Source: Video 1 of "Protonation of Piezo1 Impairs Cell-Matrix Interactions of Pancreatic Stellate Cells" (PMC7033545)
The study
The authors isolate pancreatic stellate cells from healthy wild-type C57BL/6J mice and test how the mechanosensitive channel Piezo1, its activator Yoda1 and acidic pH affect calcium entry, migration and cell-matrix interactions, on 2D substrates and in 3D spheroids.

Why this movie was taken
It belongs to the 3D assay. Spheroids of 5,000 cells, formed in hanging drops, are embedded in a collagen I-rich matrix with laminin, fibronectin and collagens III and IV. Microbeads of 1 µm are mixed in so that any matrix movement can be followed. Medium contains 50 ng/ml PDGF. The caption does not say whether this spheroid received Yoda1 or vehicle, or at which pH. Single panel, transmitted light (phase contrast), no fluorescent marker; part of one spheroid and the adjoining matrix are in view. The printed clock runs from 0 h to 39 h. Scale bar 100 µm.

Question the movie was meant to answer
What happens over time at the spheroid boundary and in the surrounding matrix, and do the beads move, and if so how?

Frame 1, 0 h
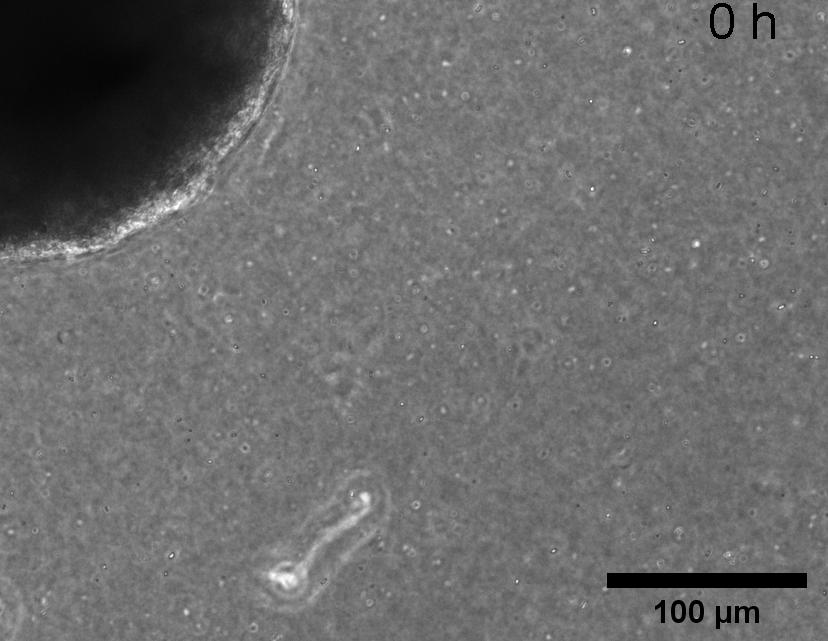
Pancreatic stellate cells are the fibroblast-like cells of the pancreas. Once activated, they become contractile, motile myofibroblasts that secrete and remodel collagen, the behaviour that drives fibrosis in pancreatitis and pancreatic cancer. Here several thousand of them cohere into a spheroid, probably through cadherin contacts and their own matrix, and PDGF in the medium should push them to migrate. To leave, a cell must extend protrusions, grip collagen, laminin or fibronectin through integrins, and pull with actomyosin. That pull should load the fibres and could open Piezo1, letting in calcium that feeds back on contraction and adhesion turnover. The beads trapped in the gel report this: traction would draw them toward the spheroid, whereas pushing or swelling would drive them away.

At 0 h the spheroid is still a closed aggregate, too thick and dense to transmit light except at its thin rim. Its margin is a smooth arc, with faint streaks lying along it, perhaps flattened surface cells, and no clear protrusions entering the gel. The beads are scattered without obvious alignment, so no matrix strain is evident yet, though only their later displacement can test that. The isolated elongated body, about 60 µm long, may be a lone stellate cell or a fibre.

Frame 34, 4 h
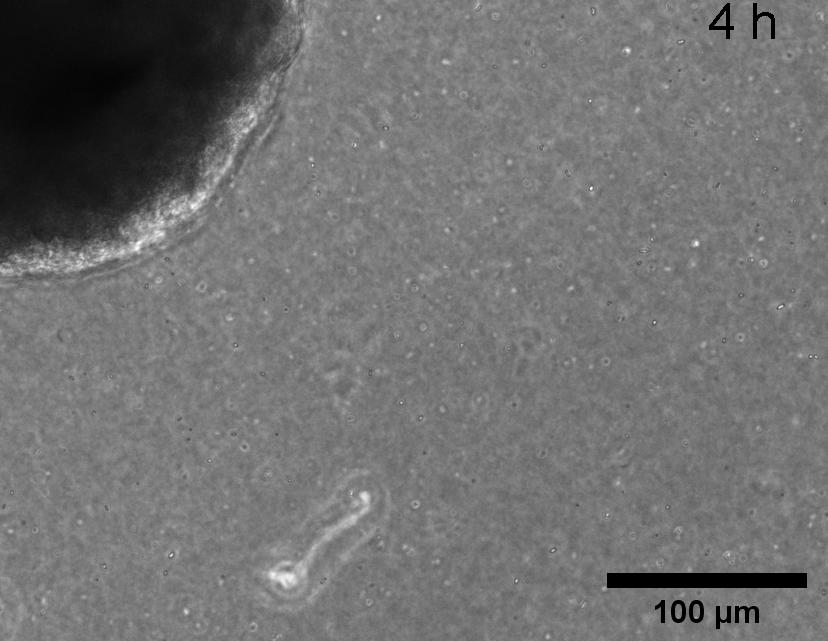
The stellate cells first press outward on the matrix and then begin to pull it in. Over the first two hours or so the spheroid margin advances by a few micrometres, up to about 8 µm in places, and its light-transmitting rim broadens. Beads within about 40 µm of it move outward by about 1 µm, and those farther away by progressively less. Surface cells are probably loosening and spreading on collagen, though settling or flattening of the aggregate would push the gel in the same way.

From about 3 h the direction reverses. Beads several tens of micrometres from the edge now creep back inward and by 4 h lie about 1 µm closer to the spheroid than at the start, while distant ones have moved less than half a micrometre. The gradient argues against stage drift and the inward direction against continued swelling. The likely cause is integrin-anchored cells pulling fibres with actomyosin, before any cell has visibly left. Whether Piezo1 contributes cannot be read here.

The isolated elongated body has neither changed shape nor moved, so an inert fibre or a quiescent or dead cell now seems likelier than a migrating stellate cell.

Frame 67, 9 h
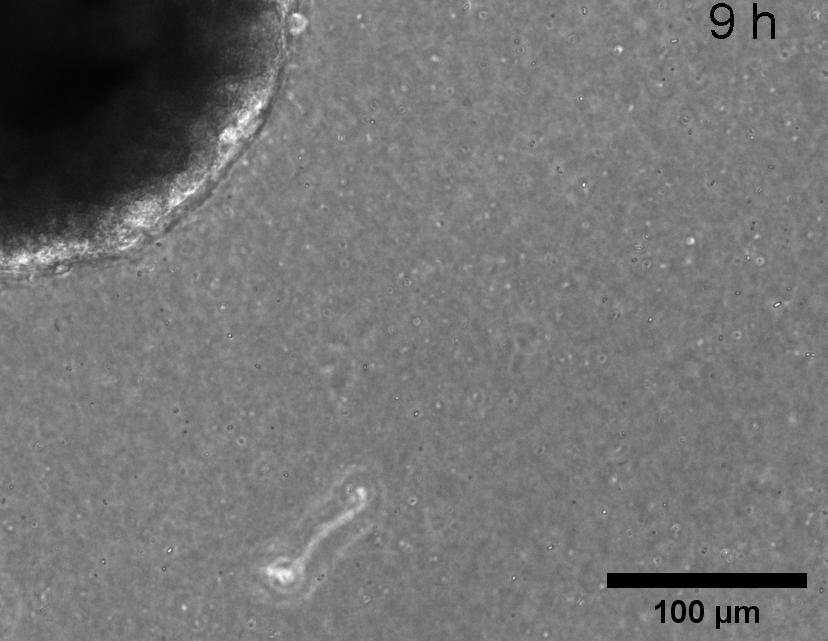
The spheroid now contracts as a unit and hauls the gel in with it. Beads within several tens of micrometres of the boundary have moved about 5–8 µm toward the spheroid, those farther out about 3–4 µm, and the most remote about 2 µm. The movement is gradual, as expected if sustained actomyosin tension passes through integrins into a connected collagen network.

The margin has also retreated several micrometres along much of its arc, so the earlier advance was probably transient settling or flattening rather than the start of invasion. Traction alone could leave the margin in place; its retreat suggests that surface cells also pull on one another and compact the aggregate.

In the last half hour a rounded, cell-sized body has popped out at one flank, with a smaller bump at another. They could be emerging, dividing or dying cells, and no cell has clearly invaded. The isolated elongated body shifts 2–3 µm with neighbouring beads, its shape unchanged, so the gel is carrying it passively.

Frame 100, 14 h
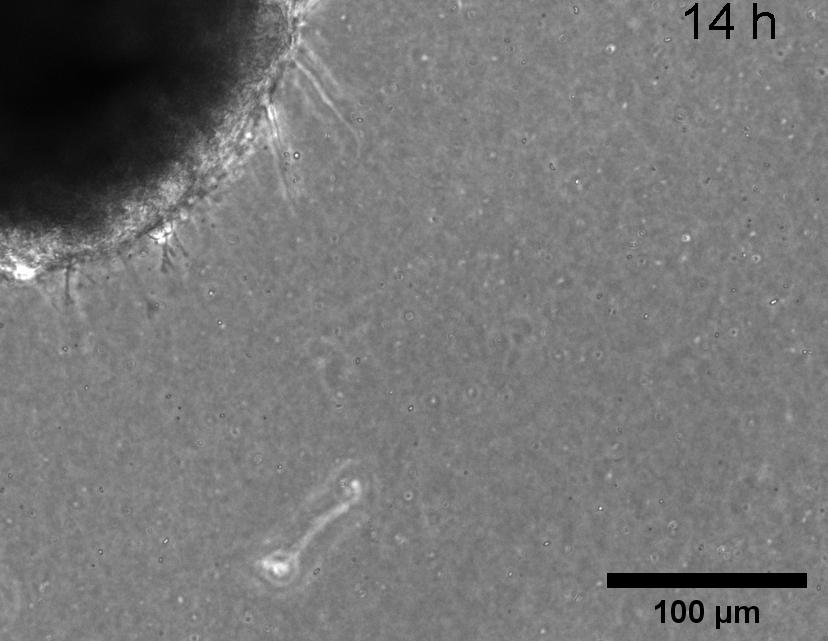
The stellate cells now switch from pulling as a closed aggregate to invading. From about 11 h one flank roughens, and within an hour or so a slender process leaves it. It reaches roughly 75 µm before the visible length falls back to about 55 µm, suggesting partial retraction unless the tip has left focus. A neighbouring pair then grows to about 60 µm, while short, branched processes of about 20 µm sprout along the margin. The branching fits exploratory protrusions, probably actin-driven and encouraged by PDGF; some straight, paired lines could instead be tensed collagen bundles. No cell body has clearly detached.

Traction continues: beads nearest the margin move another 6–8 µm inward, distant ones 2–3 µm. The distant gel moves at the same slow pace while the first scouts extend and speeds up only from about 13.5 h, as processes multiply. Because inward movement preceded them, long protrusions cannot have started the contraction, though more grips on the gel may now add to it.

The rounded flank body flattens against the margin within about an hour, and an elongated cell then lies there. It was probably a living cell that briefly rounded and re-spread.

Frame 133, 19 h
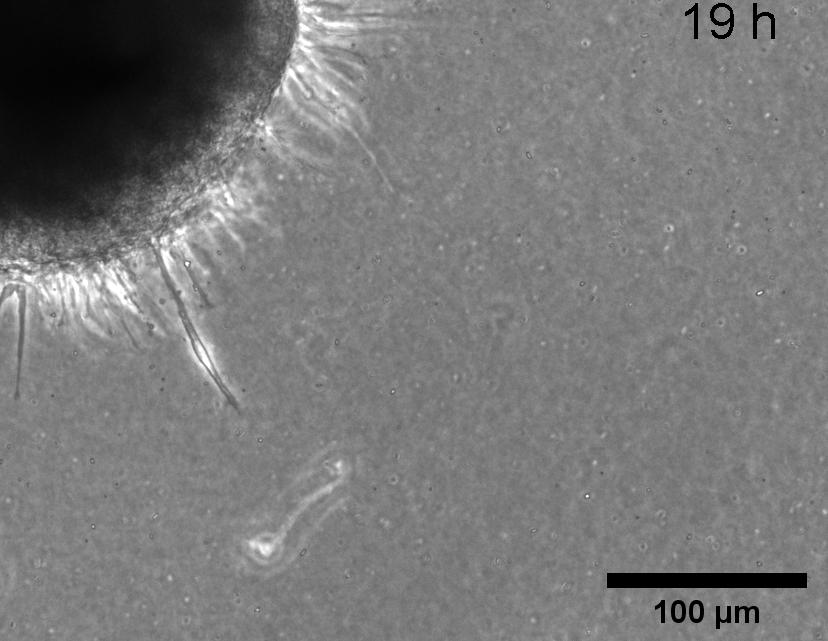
Invasion now spreads along the visible margin, and at least one stellate cell brings its body out of the spheroid. At about 15 h it emerges behind forked protrusions. By 17 h its body lies about 35 µm out, trailing a thin tail, and its leading tip advances roughly 80 µm over the interval. This fits mesenchymal migration: the front grips matrix while actomyosin pulls the rear forward. At 18 h its tail and a second process with a branched, outward-facing tip stand apart in one line, and by 19 h the two have joined. That branched tip makes a follower in the leader's track likelier than its own tail. The leader's paired outlines bound a cell body, making collagen bundles a less likely explanation for the similar paired lines seen earlier.

Traction strengthens as this crown of protrusions grows. Beads 60–100 µm from the margin move about 15 µm inward and distant ones 8–10 µm, two to four times the previous interval, and the hourly rate is still rising. Their paths converge on the spheroid, arguing against drift. The isolated body is carried 11–12 µm, its shape essentially unchanged. More anchored, pulling cells probably explain the increase; Piezo1's share remains unreadable.

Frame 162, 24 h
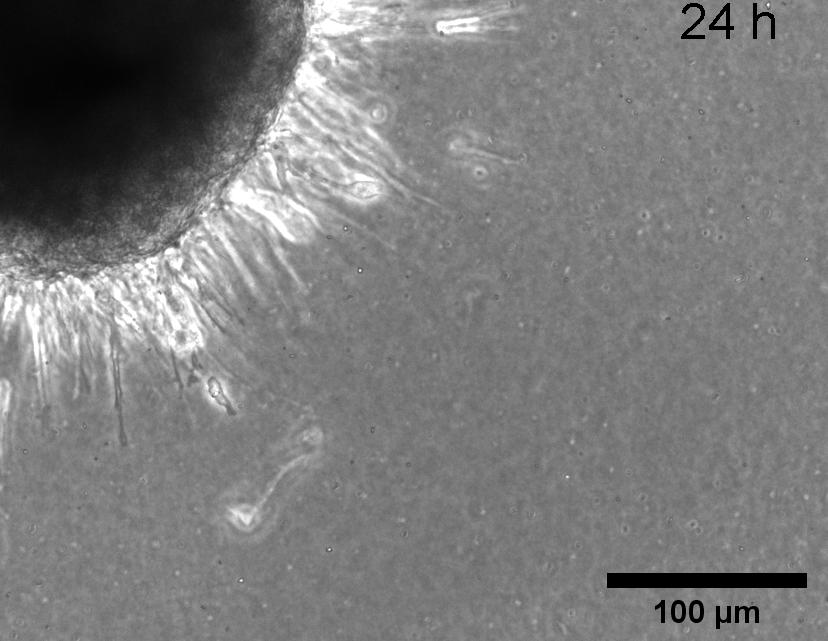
The stellate cells now move from sending out scouts to invading as a crowd, and some escape outright. The crown of processes thickens along the visible margin, and several bodies lie beyond it. One appears rounded soon after 22 h behind a slender process; within about 20 minutes two bodies lie there, one staying round while the other elongates and leaves. Division is possible, but two cells emerging one behind the other would look the same. The mover advances roughly 12 µm between 23 and 24 h and ends about 85 µm out.

The earlier leader, rejoined from behind, keeps contact with other cells until 22 h, when a clear gap opens and a compact body about 25 µm long is left with cells behind it in the same track. It then slips back about 12 µm with the inward-moving gel, so net progress depends on outrunning matrix retraction.

Traction climbs to the fastest yet, with distant beads moving about 3.4 µm per hour between 21 and 23 h and 12–14 µm over the interval. The inert body is carried 19 µm. More contractile cells gripping the network would explain this.

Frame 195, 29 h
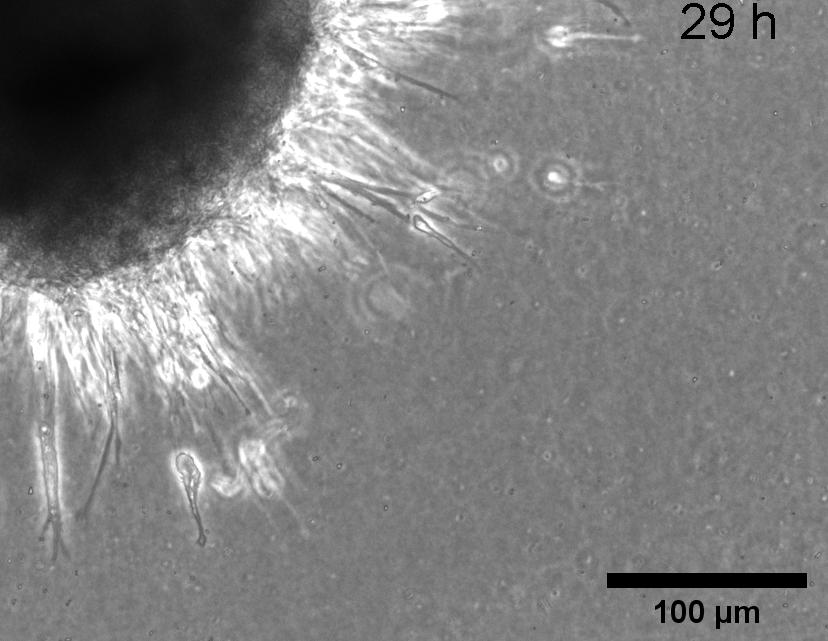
The stellate cells now escape repeatedly along the margin, and single cells outrun the gel they are hauling in. On one flank a forked process appears by 25 h, its cell body follows, and a thin tail still joins it to the spheroid at 28 h. By 29 h no tail is visible and the cell, about 45 µm long, lies roughly 100 µm out, so its rear has probably lost adhesion. Another detached cell advances about 55 µm, fastest early on, then rounds its body behind a long leading process. The margin blurs as the crown thickens.

Invaders also reach the inert elongated body. A process touches it at about 26 h; a cell then rounds beside it, sends a new process past it and draws its body across. By 29 h the thread between its two ends is hidden or broken.

One rounded body, by contrast, stays round from 25 h and drifts about 13 µm inward, as the nearby gel does. Hours of rounding argue against mitosis and suggest a cell with little grip, perhaps dying.

Traction eases from its peak: distant beads move 12–15 µm, just under 3 µm per hour and slower by the end. Possibly the compacted collagen now resists more, or escaped cells pull in other directions.

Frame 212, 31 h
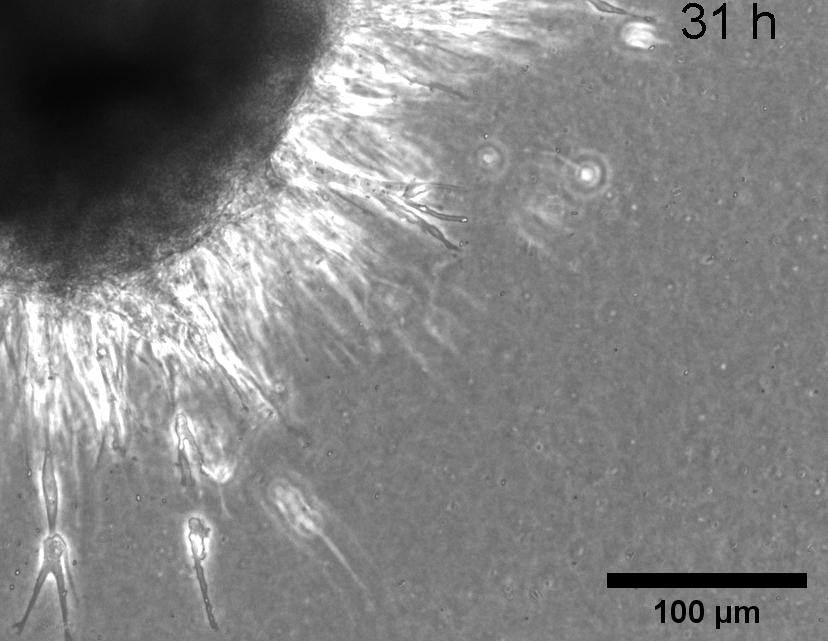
The stellate cells now stream out along shared tracks, with followers behind leaders. The detached cell that had cleared its tail keeps its elongated shape as it advances about 35–40 µm in roughly 2 h, and a new spindle-shaped cell appears behind it along nearly the same path. Another leader pushes its forked front about 40 µm outward while a second cell closes up behind it. That cell balls up for under an hour at about 30 h and then tapers along the leader's rear. Two bodies were already distinct before the rounding, so it is a follower rather than a daughter. Leaders may leave aligned or partly cleaved collagen that eases passage, as fibroblasts do for tumour cells that follow their tracks (PMC8375131), but the matrix fibres are not resolved.

Escape is not uniform. One distant cell moves about 15 µm, then stalls with a rounded body; its visible process now points back toward the spheroid, suggesting a tail or reversed polarity. The persistently round body drifts another 5 µm inward with the gel, supporting passive carriage.

Trackable beads move about 5–6 µm toward the spheroid, slightly over 2 µm per hour and well below the peak rate. Contraction therefore persists, at a gentler pace, as cells leave.

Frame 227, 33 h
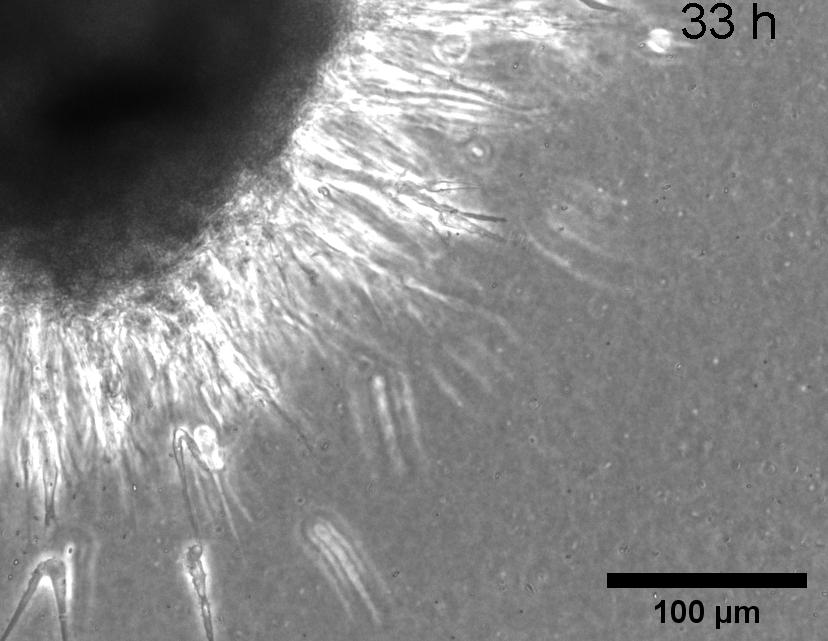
The stellate cells keep invading, but individual cells now pause, back up and reorient. The distant cell that had stalled crawls about 40–45 µm back toward the spheroid, far more than the gel moves, until it reaches the persistently round body and can no longer be distinguished. Its inward-pointing process was therefore probably a new front, though contraction of a still-anchored tail could also have hauled it in.

Another detached cell stays rounded for over an hour, then elongates and resumes outward movement, as expected if it must rebuild adhesions before pulling. The forked leader separates from its follower, which slips back into the crown before a process re-emerges along the track. The leader's body, now arched between two diverging arms, advances only about 10 µm, perhaps because two fronts compete.

Another slightly defocused cell emerges, and the dense margin shifts outward by roughly 10 µm, probably as cells feed the crown. Trackable beads still move 4–6 µm inward, so traction persists.

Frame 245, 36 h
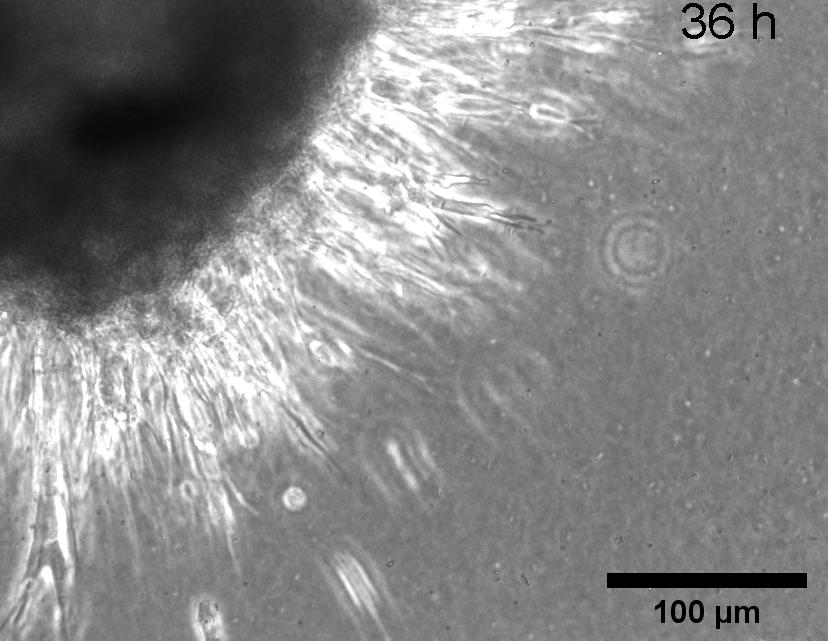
The stellate cells keep invading, and several now change shape as they do, so grip and propulsion are repeatedly lost and rebuilt. A spindle-shaped cell well beyond the crown rounds up between 34 and 35 h and is still round at 36 h. Mitotic entry or loss of adhesion would both fit; no daughters are visible, and defocus hides detail.

Near the crown, another body emerges, pauses with a rounded outline, then advances about 15 µm behind a leading process. On the lower flank a small round cell appears by 34 h, and by 35 h an elongated body and a smaller one lie there. A small round body then sits at the rear of a detached spindle cell, and at 36 h one lies nearer the crown. Successive emergence or a division would both fit. The forked leader is rejoined by a strand from the crown, probably its follower catching up along the track.

The dense margin shifts outward another 8–10 µm, and the opaque core's darkest region moves similarly, while beads move about 5 µm the opposite way, converging on the spheroid at an undiminished 2 µm per hour. Drift cannot do both. The aggregate may be displaced or spreading bodily while its cells still pull the gel in, which weakens my suggestion that cells feeding the crown explain the shift.

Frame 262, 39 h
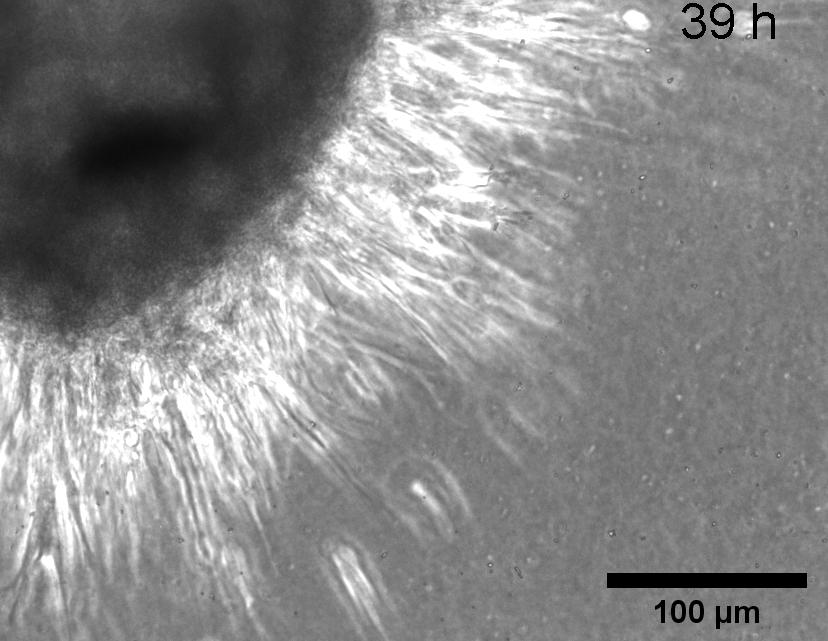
The stellate cells end the movie still invading and recovering from rounding. The rounded cell near the crown spreads by 37 h behind a forked front, so its rounding was a pause in migration. The defocused spindle cell that rounded by 35 h stays round until about 38 h. Within roughly ten minutes elongated outlines replace it, and over the next half hour these withdraw some 25 µm toward the crown. It probably re-spread and turned back; more than three hours of rounding makes ordinary mitosis less likely. Another cell has rounded on one flank since 37 h.

One detached cell moves about 20 µm outward; another shortens, slips back about 15 µm, then regains its position, consistent with lost and rebuilt adhesion.

The crown fills outward, and the margin and dark core move about 10 µm farther, while the core transmits more light. Beads still move 5–6 µm the opposite way, toward the spheroid, so drift does not explain the margin's advance. Contraction of the gel began before invasion and continues to the end, at about 2 µm per hour far from the spheroid and without slowing. Piezo1's role cannot be judged from this movie alone.

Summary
Activated stellate cells use one machinery for two tasks. Integrin-anchored actomyosin probably pulls collagen inward, and the same grip lets cells crawl outward. Pancreatic stellate cells are known to generate such traction through myosin light chain (PMC5023948). The fibres, adhesions and molecules are not visible here, so this mechanism is inferred.

At 0 h the spheroid was closed and smooth-edged. For about two hours its margin spread and nudged nearby gel outward by about 1 µm. From about 3 h beads crept toward it, and by 9 h the margin itself had retreated slightly, so the aggregate contracted as a unit. From about 11 h slender processes entered the gel. A cell body emerged at about 15 h, stood clear for a time at 18 h with a follower behind it, and was free again at 22 h. Processes became a dense radial crown by 24 h. Traction rose with them: distant beads moved about 0.5 µm per hour at 10 h, peaked near 3.4 µm per hour at 21–23 h, then eased to a steady 2 µm per hour from about 29 h.

By 24 h the inert body had been carried nearly 40 µm inward without lasting shape change; invading cells reached it at 26 h. From 29 h spindle cells moved beyond the crown, some sharing tracks; by 33 h others had paused or turned back. Invasion was still filling outward at 39 h, when the spheroid margin had itself advanced.

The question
The movie answers this clearly for the main behaviour. Stellate cells leave the spheroid and invade radially, as 14, 24 and 33 h show. The beads do move: after a slight early outward shift near the margin, they travel gradually toward the spheroid until the end. Near beads move farther during the first 20 h, distant ones follow the same course with smaller steps, and their paths converge on the spheroid, which argues against drift. The matrix is therefore pulled in as cells move out.

Limits remain. Late on, the crown hides beads close to the spheroid, so only matrix farther out can be followed, and one focal plane of part of one spheroid misses movement in depth. Without known treatment or a control, the movie cannot assign any effect to Piezo1, Yoda1 or pH.

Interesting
1. Gel contraction precedes visible protrusions by about eight hours. Embryonic fibroblast spheroids also contract collagen before invading (PMC13639091). Surface cells may tense and align collagen before using it as a path. I am confident of the order, but not that one enables the other. Inhibiting myosin only during the first 10 h, with collagen reflection imaging, would test this.

2. Followers appear along leaders' paths (from about 18 h, and again at 30–31 h). Leaders may leave cleaved or aligned matrix. I am fairly sure of the shared tracks, but the cause is a guess. Sparse cell labelling, a collagen-cleavage probe and protease inhibition would separate tunnels from alignment and daughter cells.

3. Between about 30 and 39 h the core transmits more light, leaving a small dark patch, while its margin advances about 30 µm. The aggregate may be thinning as cells leave, or spreading and shifting under uneven pull, with dense or dying cells at its centre. The change is clear and the surrounding brightness stays constant, so illumination is an unlikely cause; focus could still contribute. Whole-spheroid volume imaging with nuclear and death markers would tell.

